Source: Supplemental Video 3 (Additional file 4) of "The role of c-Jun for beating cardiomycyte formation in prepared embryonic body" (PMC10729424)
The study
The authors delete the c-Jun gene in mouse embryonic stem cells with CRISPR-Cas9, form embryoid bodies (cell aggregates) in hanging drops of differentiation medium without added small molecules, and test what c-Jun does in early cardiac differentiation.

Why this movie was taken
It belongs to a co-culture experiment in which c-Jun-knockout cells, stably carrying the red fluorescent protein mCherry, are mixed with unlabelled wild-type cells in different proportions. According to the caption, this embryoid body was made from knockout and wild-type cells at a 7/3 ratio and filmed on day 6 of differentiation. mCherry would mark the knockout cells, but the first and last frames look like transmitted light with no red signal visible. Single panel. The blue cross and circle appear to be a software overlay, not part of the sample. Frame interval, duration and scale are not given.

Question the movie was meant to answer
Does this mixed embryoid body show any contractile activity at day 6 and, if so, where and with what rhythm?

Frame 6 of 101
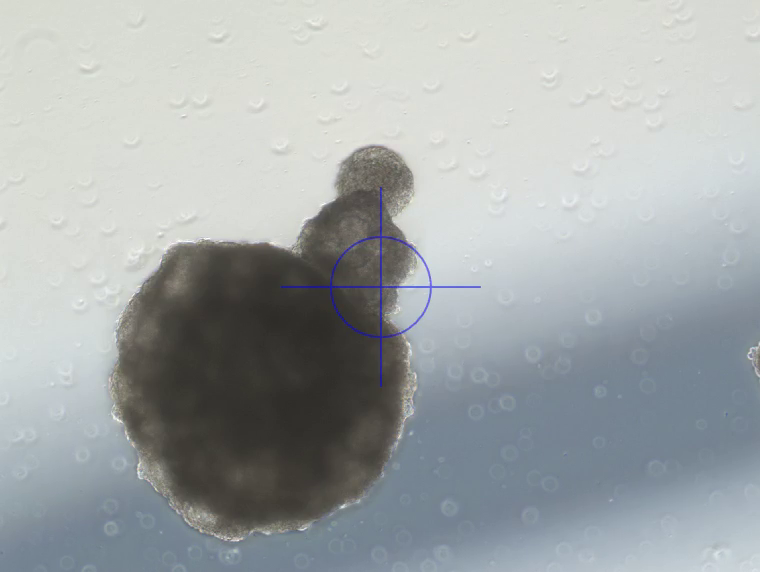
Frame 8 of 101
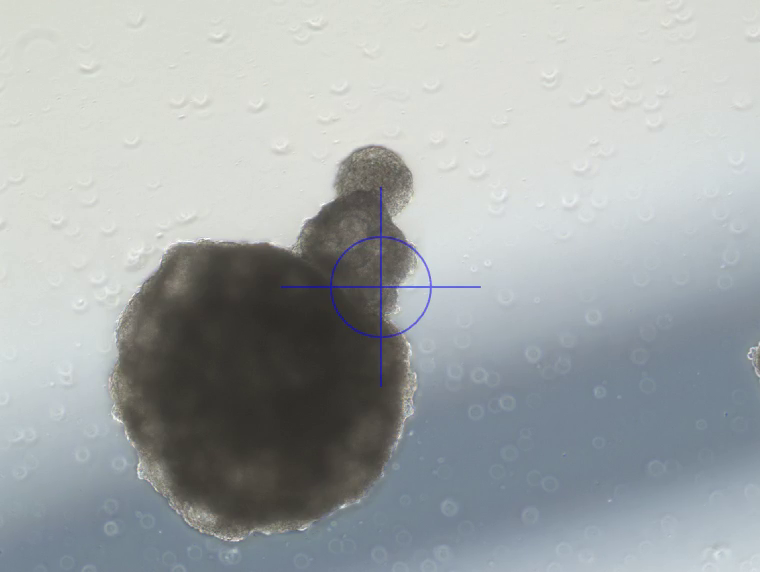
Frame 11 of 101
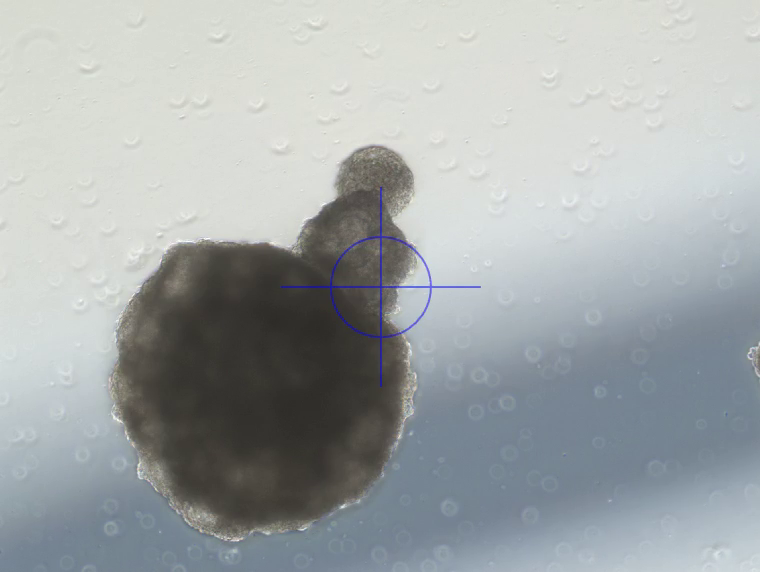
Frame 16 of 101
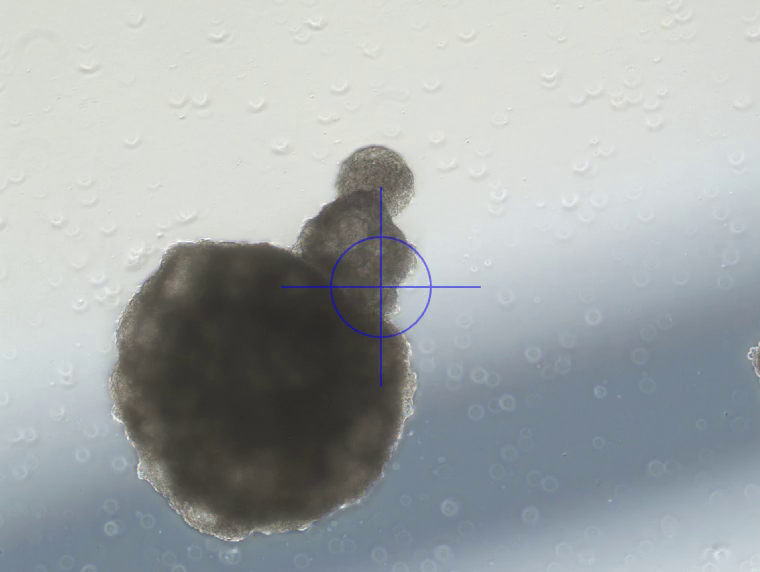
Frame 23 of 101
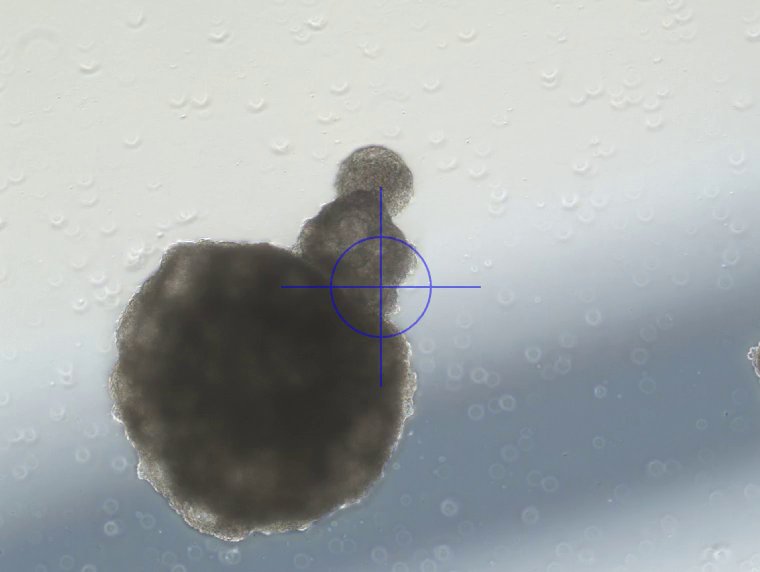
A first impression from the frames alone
Beating is confined to a small outgrowth of a much larger, mechanically silent body. In all six cycles the cap and upper lobe swing, while the core's rim, the notch and the lobe's base stay still (frame-by-frame reading in the notes). Excitation that reached contractile tissue in the core should tug at least part of its rim. Cardiomyocytes may therefore have formed mainly in the outgrowth, excitation may be blocked at its base, or the thick core may damp internal force. The background does not predict a beating region with such a sharp limit in a mixed aggregate.

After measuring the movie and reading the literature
Only the small outgrowth visibly beats
In this one mixed embryoid body, six of six beats move the small side outgrowth (about 9% of the visible area) while no measured part of the large body's far outline follows the beat; the authors already describe such a beating bulge, and the opaque centre cannot be judged from this movie.

Two things cannot be tested with this movie: what the opaque core's interior does, and where excitation or cardiomyocytes lie. A synthetic 1 px shift of the core's centre reads as zero, and there is no calcium or troponin image of this body.

What can be seen is its outline. In six of six beats the small outgrowth, 9% of the visible area, swings about 1 px to the left. None of 33 rim blocks on the far side of the core follows the beat, against 16 of 27 outgrowth blocks. On the whole annulus, 8 of 65 blocks follow it and all 8 lie on the outgrowth or its junction. The first reader's refuting result, a beating core rim, was not found.

Some measurements cut against the reader's wording. The outgrowth's left base moves slightly (0.03 px), and motion fades over 50-75 px, so the border is graded. A few core sites are marginally above the null, mostly through one or two beats. Compression leaves 87% of rim pixels unchanged per step. Injected rim motion of 0.5-1 px survives compression harsher than the real file's, but 0.25 px nearly vanishes, and at the harshest setting 0.5 px does too. 'Silent' thus means less than about 0.5 px at the far rim.

The other movies set limits. Three of three knockout-containing bodies beat and have bulges; the wild type has neither. In raw motion none of the three has a still core. Once the core's rigid rocking is removed, the original knockout body confines its beat to the bulge (52 of 60 bulge blocks, 1 of 37 rim blocks). The 9/1 and pure-knockout bodies do not: 24 of 38 and 33 of 37 rim blocks still move, actively or by being pulled. A still core is therefore a feature of this specimen, not of mixed bodies.

The likeliest biology is contractile tissue mainly in the outgrowth, bending on its neck; which part shortens, and why the core does not rock, are inferences. Conduction block has no positive support. 

The paper already reports that bulges beat and links them to cardiomyocyte formation, with only a few per cent troponin-positive cells in day-6 knockout bodies. Regional beating is also described in gastruloids and in heart organoids with beating extrusions. What is left is a measured stillness of one rim. One lead remains: red signal appears in core and outgrowth alike in the figure of this body, by eye only.

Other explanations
(a) Cardiomyocytes also in the core, coupled but hidden by thickness, opacity or compression: about 15%. For: centre untestable, small rim motion could be lost; rims of the 9/1 and 10/0 EBs do deform, actively or passively. Against: 0 of 33 far-rim blocks. 
(b) Excitable core tissue cut off by conduction block at the base: about 3%, untested. No positive evidence. 
(c) Compression alone makes a beating core look still: about 2% for motion above 0.5 px. For: 87% static rim, and the crf 36 injection lost 0.5 px. Against: the real file is less compressed than the crf 32 test, which kept 0.5-1 px; the other movies show rim motion. 
(d) Drift, focus or stage motion: excluded as the cause of the six beats; the far rim does not follow them.

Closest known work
Nearest: PMC10729424 (source, opened): bulge beating in words, figures and videos. Left as new: only the measurement that the far rim of one EB is still within about 0.5 px. 
PMC8709242 (review, passages opened): a human heart organoid that stays round, then develops 'an extrusion containing beating cells'; same form, other species and protocol. 
PMC11585638 (passages opened): mouse gastruloids with beating areas primarily anterior; same regional limit, added cardiogenic factors, no knockout. 
PMC2958120 (passages opened): 'a region of beating cardiomyocytes' forms within an EB, hanging-drop mouse EBs; no bulge. 
PMC8633008 (passages opened): motion tracking of beating areas in plated mouse EBs; method only. 
PMC3925315 (abstract only): sorting in cadherin-null chimeric EBs; no beating.

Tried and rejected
Pseudo-beat null keeps residual cap motion because the pseudo-beats are shifted only 5-8 frames; circular-shift null is invalid in rhythmic movies. Cap phase correlation gave 0.57 px, lower than the 1.0-1.4 px from flow, with the opposite sign convention. Strain maps too noisy. First injection run ended after five conditions; rerun in a check. I first analysed ko Video 2 at a period of 5.07 frames, where 0 of 70 bulge blocks passed; its spectrum peaks at 9.71 frames, so I corrected the test in a check. The earlier rim/seed ratio of 0.37 for that movie is withdrawn. Wild-type motion after frame 74 is mainly rigid (R2 0.885) and irregular, so it was not counted as a beat; a beat cannot be formally excluded in those 21 frames.

